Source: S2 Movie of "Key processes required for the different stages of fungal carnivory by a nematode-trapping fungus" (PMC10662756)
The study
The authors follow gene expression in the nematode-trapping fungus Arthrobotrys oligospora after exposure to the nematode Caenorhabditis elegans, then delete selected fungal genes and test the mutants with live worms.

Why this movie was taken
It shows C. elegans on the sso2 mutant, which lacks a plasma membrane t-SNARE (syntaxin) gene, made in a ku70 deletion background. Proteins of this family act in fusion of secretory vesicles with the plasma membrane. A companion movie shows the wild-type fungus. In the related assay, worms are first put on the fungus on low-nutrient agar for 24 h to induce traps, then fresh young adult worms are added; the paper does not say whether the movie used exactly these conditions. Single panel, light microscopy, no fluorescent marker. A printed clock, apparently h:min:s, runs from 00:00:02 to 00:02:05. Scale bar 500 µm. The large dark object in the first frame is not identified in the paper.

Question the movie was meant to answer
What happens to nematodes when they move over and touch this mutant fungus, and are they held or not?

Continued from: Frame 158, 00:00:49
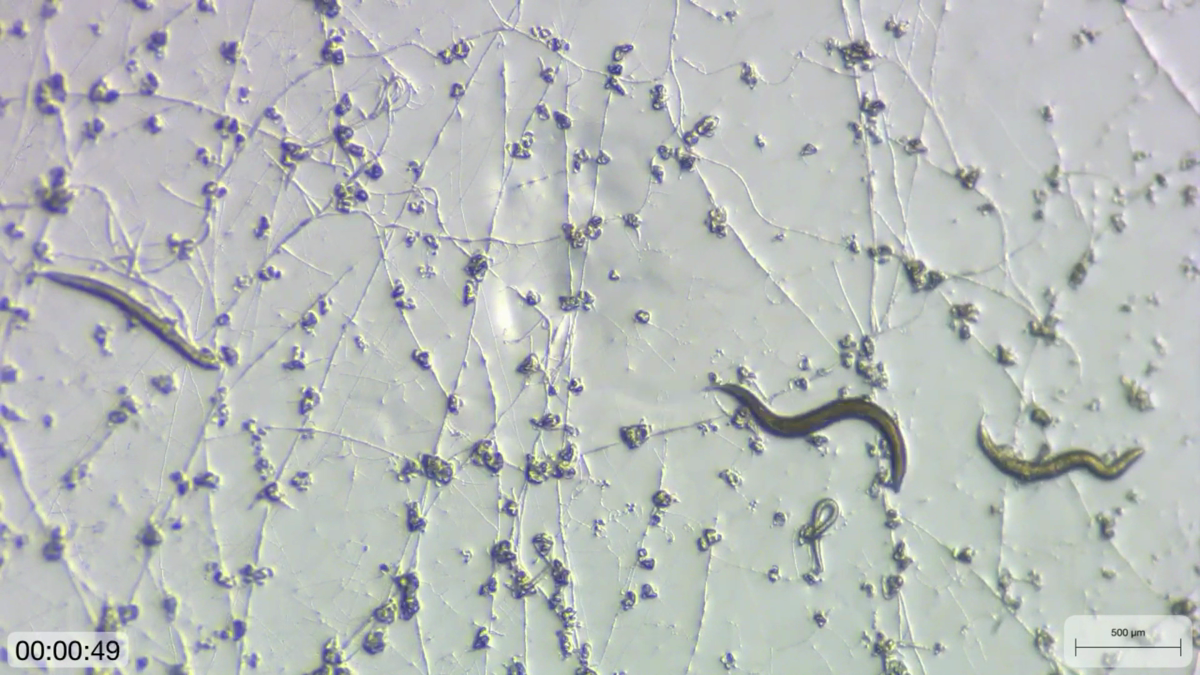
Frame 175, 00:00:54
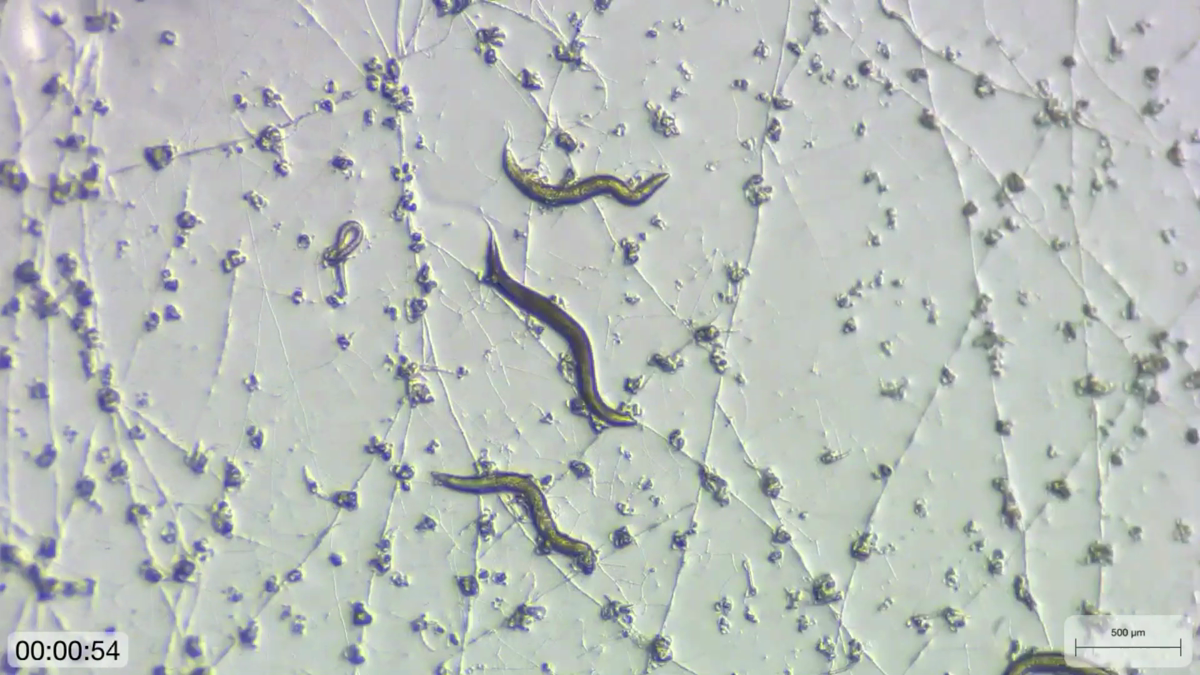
The delivered adult keeps crawling head first, and the mutant's traps still do not stop it. Measured against the small looped worm, it advances roughly 1.3-1.4 mm in about five seconds, near 270 µm/s, by alternating body bends. It crosses the trap-bearing strand it had just met and passes between the two still worms. Most of this travel comes early. In the last second or so its pace falls as the head bends among a row of clusters, which could be steering, obstruction or brief sticking. Whether the head comes free will help separate these.

The view has followed the worm and now includes another adult that looks still over about two seconds, its body pressed against clusters. Like the motionless adult nearby, it is paler and more granular than the crawling worm. Both could be earlier worms that the traps held or that have died, so the mutant's traps may retain some grip. Why these worms are still is not shown.

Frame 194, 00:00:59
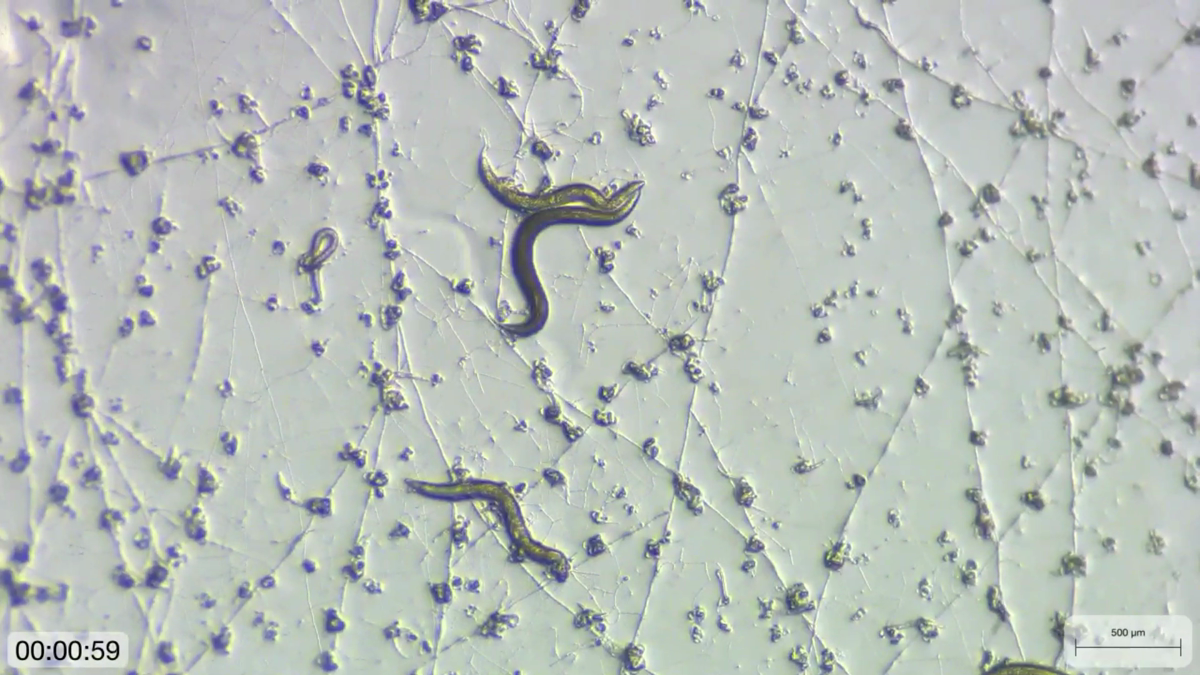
The delivered adult comes free of the cluster row, answering the last test, and does so by a second reversal and deep turn. Within about a second it backs up by roughly 0.4 mm, taking its head clear, then curls the head back alongside its own body and leads off in a new direction. Its tail, which had backed up to another trap-bearing hypha, leaves too. The late slowing therefore probably reflected an obstacle or brief sticking, not lasting capture, again fitting weak adhesion without Sso2.

The head then meets the still, bent adult and slides along its flank for about 0.3 mm, nearly stopping in the last second. Surface tension in the water film around both bodies could hold them side by side.

The still adult keeps its posture so far through this contact. Healthy *C. elegans* usually move away from touch, so it is probably dead or severely weakened, although what caused that remains unknown.

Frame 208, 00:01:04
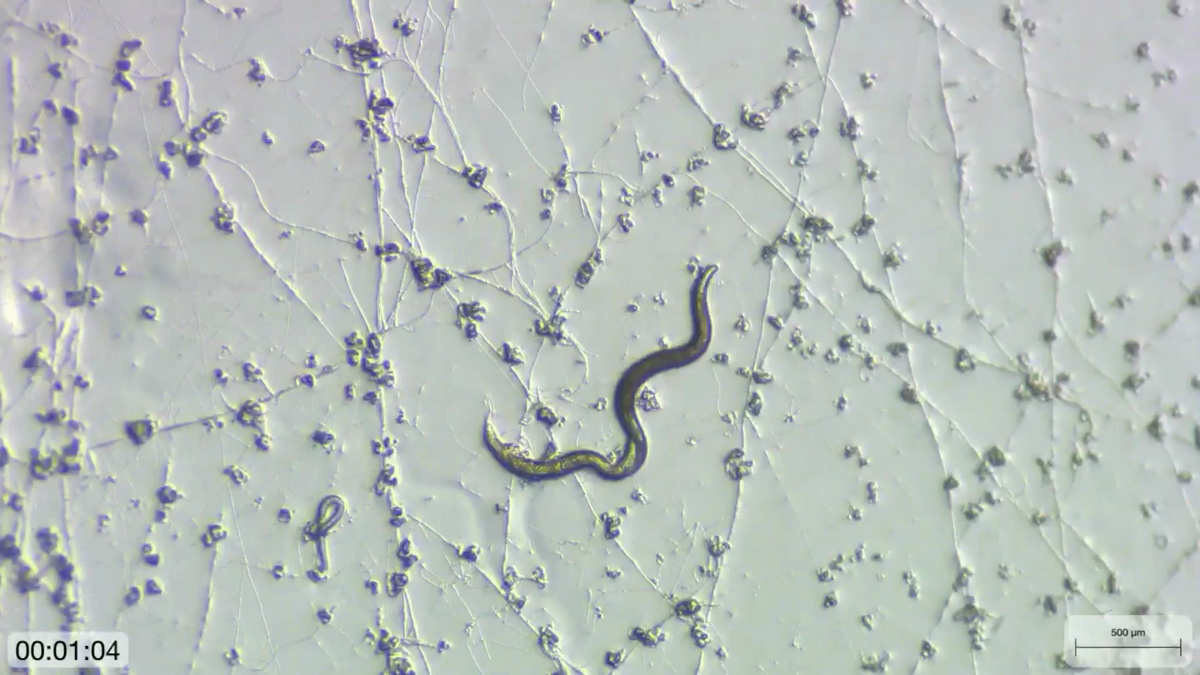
The delivered adult breaks its side-by-side contact head first, so the near stop in the last note was brief. Its head leaves the end of the still adult and advances about 0.7 mm in three seconds, then reaches another small trap cluster. There the body almost stops for about a second while the head edges across the loops, from probing or brief sticking; release cannot be judged yet. Meanwhile the tail has cleared the trap-bearing hypha and slid along the neighbour's flank, where the rear of the body still lies. Propulsion from the body bends evidently exceeds any hold from shared surface water or from glue.

The anterior flank also passes a small trap cluster, which stays in place without becoming a pivot, again consistent with weak adhesion.

Most of the still adult keeps its posture, but the end pressed by the crawler is pushed into a steeper bend, by roughly 0.1 mm. This began under contact and is probably passive, so the worm still looks dead or severely weakened. Its far tapered end lies close to a cluster and fine strands, which could mean trap attachment or hyphal growth after death. The small looped worm also remains still.

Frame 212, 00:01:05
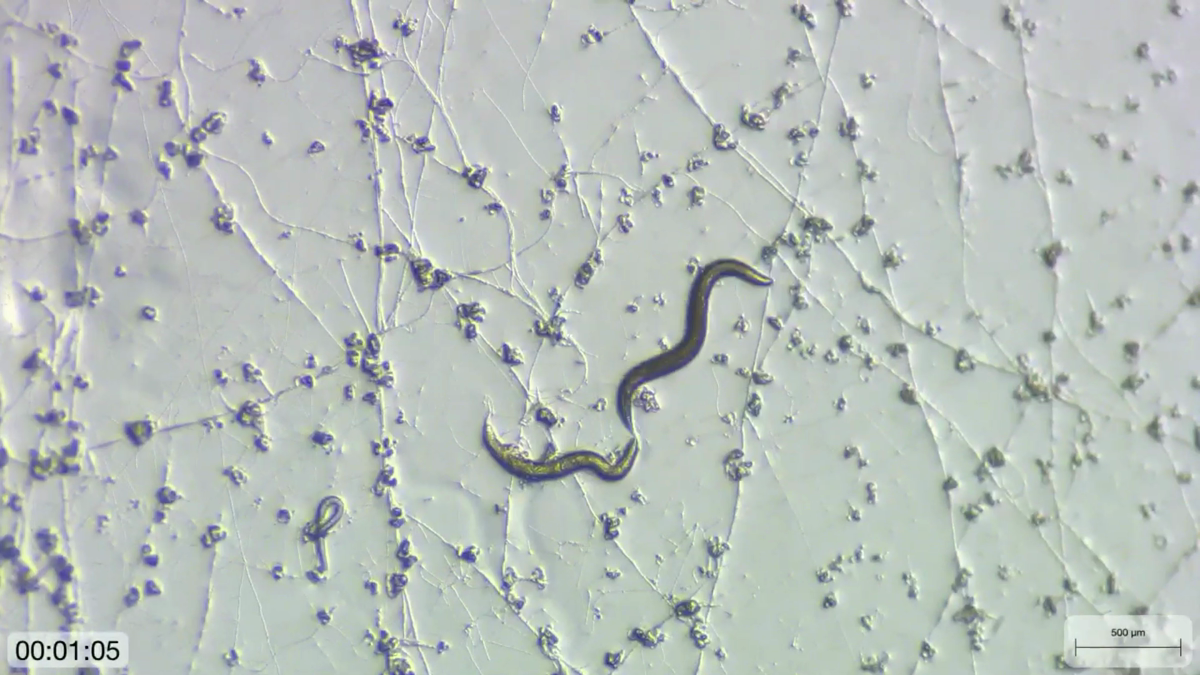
The delivered adult pulls its head off the small cluster it had just reached, so that contact does not hold it either. Within a second its head swings into a new bend and advances between 0.3 and 0.4 mm, ending beside the next trap-bearing hypha. The cluster stays in place and the body does not pivot around it, again consistent with too little working adhesive without Sso2. Its stay there, a second or so, could have been a pause, head probing or momentary sticking.

The rear draws forward along the body's curved track as the whole animal propels itself, and the flank slides past another cluster. Only the thin tail tip still lies against the near end of the still adult. That adult neither reacts nor is dragged along, so the contact between the two bodies is weak. The small looped worm remains still. The next test is whether the head passes the hypha ahead.

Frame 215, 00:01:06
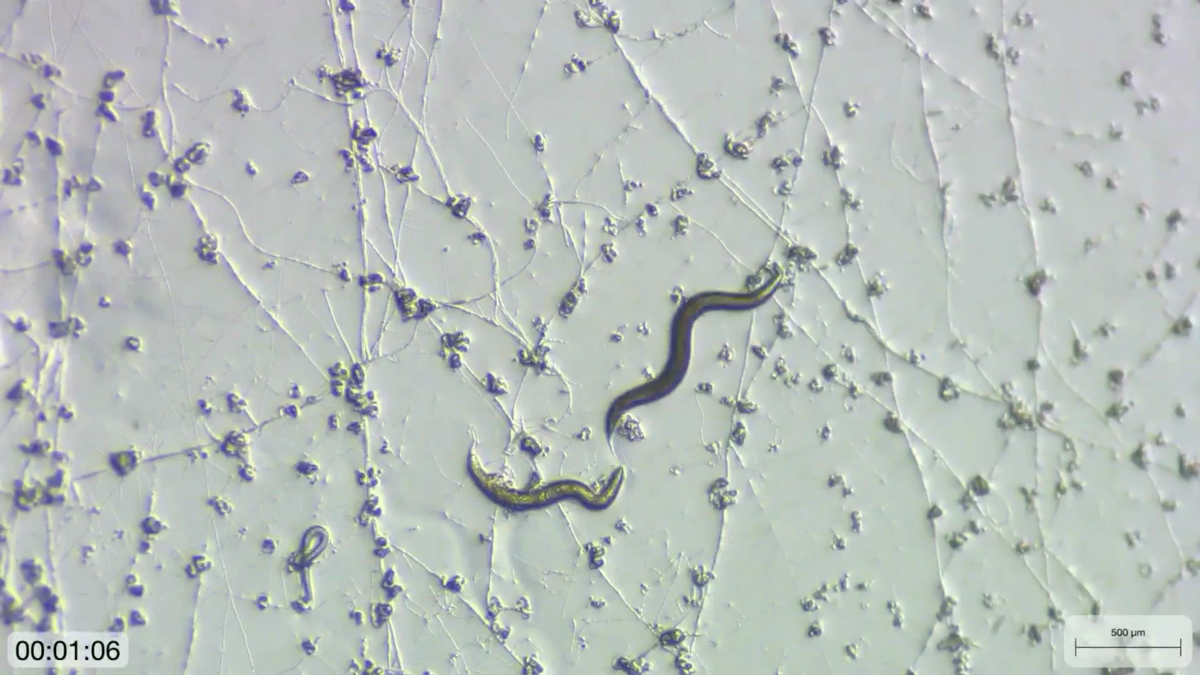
The delivered adult drives its head onto the trap-bearing hypha ahead, so the strand does not turn it back, but it now meets a harder test. The head straightens out of its hooked bend and advances roughly 0.2-0.25 mm relative to the fixed traps within about a second, ending over or against a dense cluster where hyphae cross. This contact is too recent to tell whether the cluster grips.

The rear moves less than the head, since part of the advance is unbending, but the flank slides past the cluster beside it without pivoting. The thin tail tip draws clear of the still adult, ending their contact. That adult keeps its posture and place among its clusters, so no strong bond joined the two worms, and the lack of response again suggests it is dead or severely weakened.

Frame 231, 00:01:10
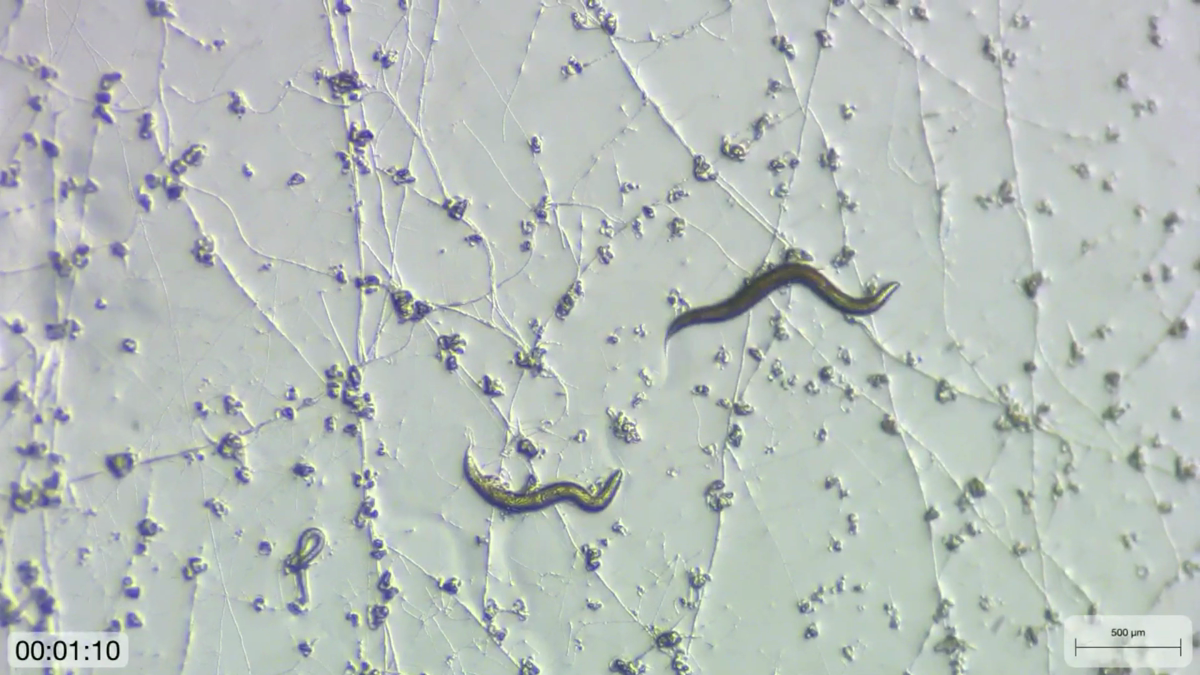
The delivered adult passes its hardest test so far: its head crosses the dense cluster at the hyphal junction and comes free. The head slides over the cluster, and the body then slows to under 0.1 mm/s for about two seconds, through brief sticking, obstruction or probing. The head swings down beyond the junction and up into the opposite bend, ending roughly 0.5 mm farther on in about four seconds.

The tail follows by about 0.5 mm, so this is true travel. The body now arches against the junction cluster, which stays in place as successive parts of the flank slide by. A cluster that gripped should have become a pivot, so this again fits poor adhesion without Sso2. The pace, near 130 µm/s, is about half that of the earlier fast runs, so obstruction or mild drag remains possible.

A faint curved trace remains beside the still adult after the tail has left, probably a track in the surface film. The still adult and small looped worm have not moved.

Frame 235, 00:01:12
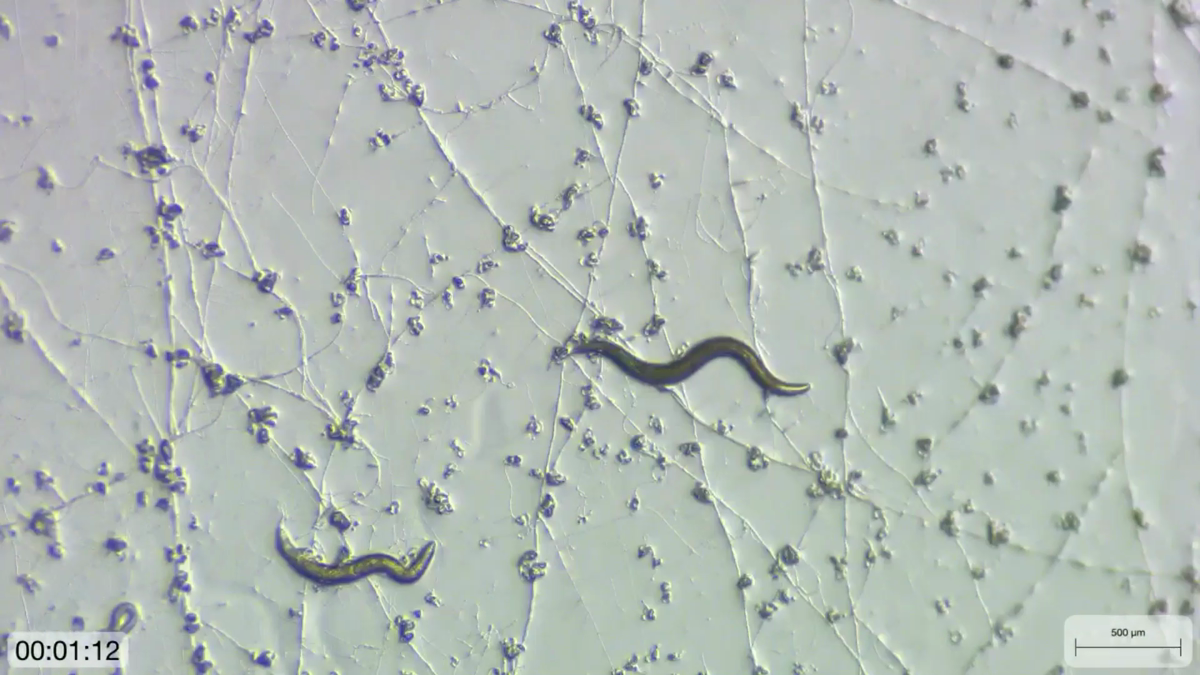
The delivered adult has drawn almost its whole length past the junction cluster, which supports the last note's reading that this trap cannot hold a passing flank. Measured against the fixed traps, head and tail each advance between 0.4 and 0.5 mm in roughly two seconds. That pace, above 200 µm/s, approaches the earlier fast runs, so whatever slowed the worm at the junction had little lasting effect.

Body bends pass rearward as the worm crawls, so the arch over the junction gives way to the narrowing tail. The head reaches the next hypha and crosses it without turning back. The clusters stay in place and none becomes a pivot, again consistent with too little working adhesive without Sso2.

The tail tip now lies against or over the junction's clumped loops, and its release is the remaining test there. The faint track in the surface film persists, and the still adult and small looped worm have not moved.

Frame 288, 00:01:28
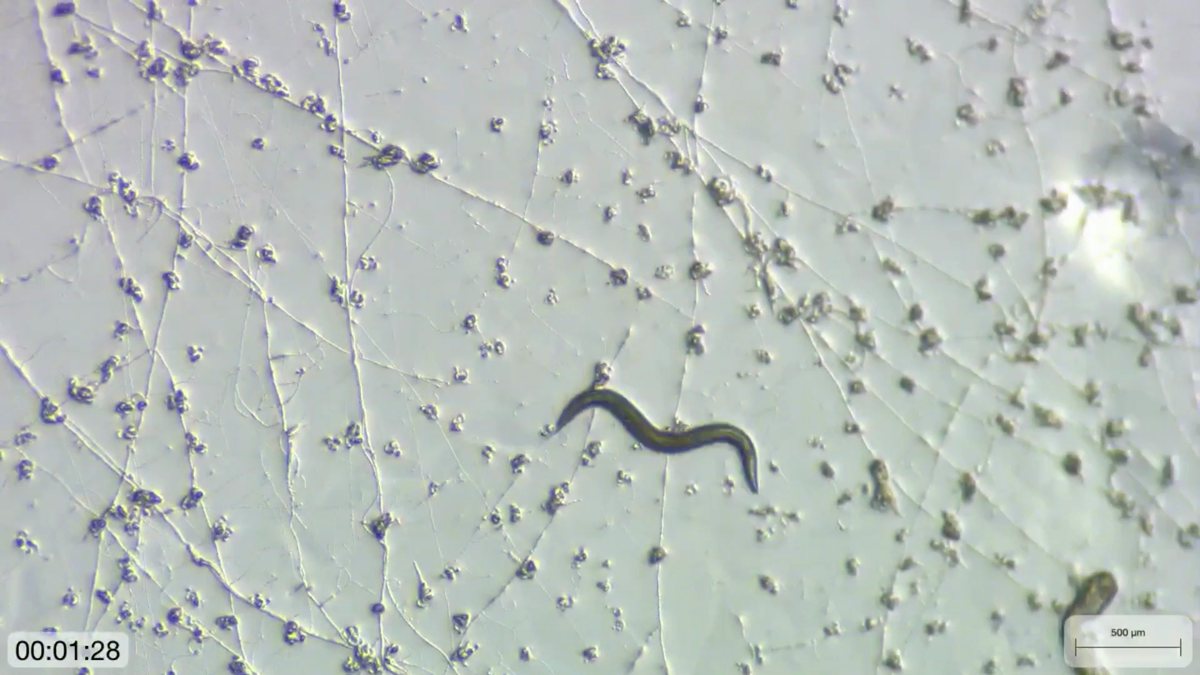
The delivered adult frees its tail from the junction cluster within a second, then backs up over the same traps and leaves them again. At 1:13 its tail is clear of the loops and its head has reached a cluster on the next hypha. The worm then reverses by about 0.4-0.5 mm in two seconds, so its rear slides back across the junction, and from 1:15 it crawls forward. The tail is clear once more by about 1:18. This third reversal has no deep turn. Nose contact with the cluster may have triggered it, since touch to the nose makes *C. elegans* back up, but spontaneous reversal or recoil from brief sticking is possible. Passing the junction forward, backward and forward again, without becoming fixed, fits too little working adhesive without Sso2.

Regular body bends then drive the worm at roughly 200 µm/s, and it ends about 2 mm beyond its position at 1:12. The head meets a cluster on a further hypha at 1:25-1:26 and passes it, and within three seconds the midbody lies against that trap without pivoting.

The still adult did not move while it remained in view. Ahead lie a small, granular body, perhaps a larva or its remains, and part of what is probably another worm. If these were caught earlier, trapping may be impaired rather than abolished, but their history is unknown.

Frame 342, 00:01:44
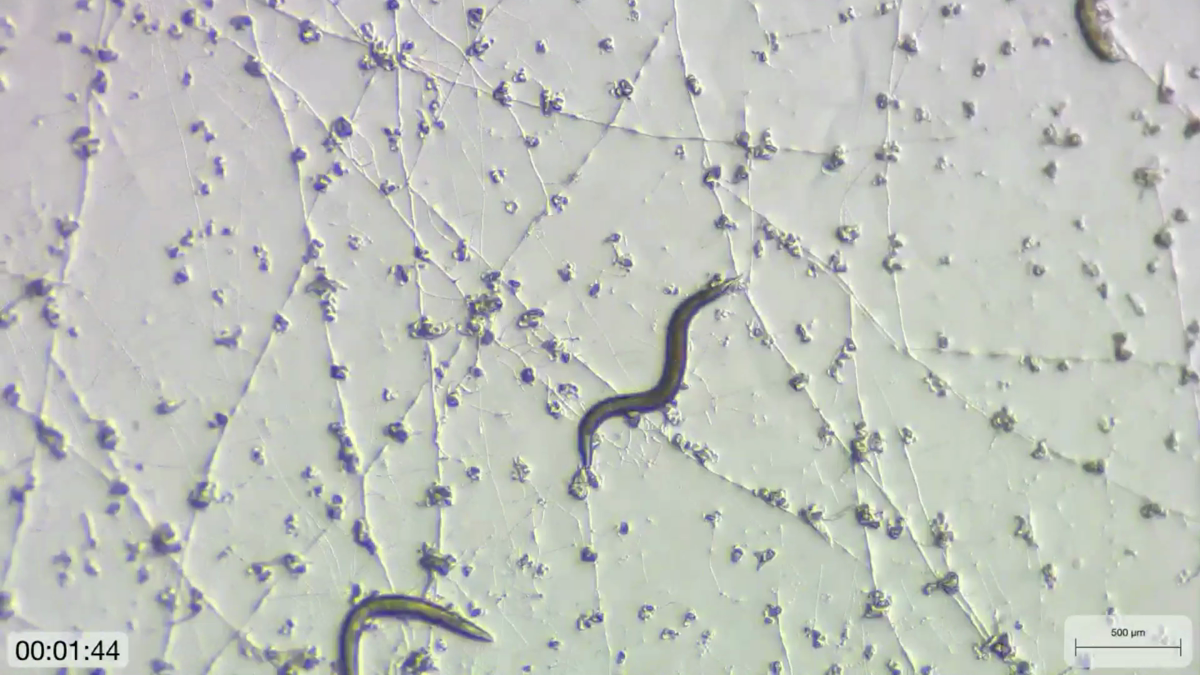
The delivered adult makes its longest run yet through the mutant's traps, with no reversal visible. Relative to the fixed clusters and the still, granular worm, its head ends about 3 mm from where it started 16 seconds earlier. Body bends keep travelling rearward. The pace drops to roughly 120 µm/s for about four seconds from 1:31, around the time the tail slides past a cluster, then recovers toward 270 µm/s in the last six seconds. Brief drag could explain the slowing, but it did not last. Repeated contacts have therefore left no obvious accumulating drag, as might be expected if glue were slowly collecting on the cuticle. This again fits traps that form but bind poorly without Sso2.

A faint curved trail follows the tail as clusters stay behind, supporting a track in the surface film over a tether. The head now rests at a new cluster and the tail tip on a strand, so neither release can be judged.

The granular worm it passes is lumpy, probably a degrading corpse, with a fine strand at its tapered end. It could be earlier prey, but its history is unknown. More worms come into view ahead, including a curved, intact-looking one.

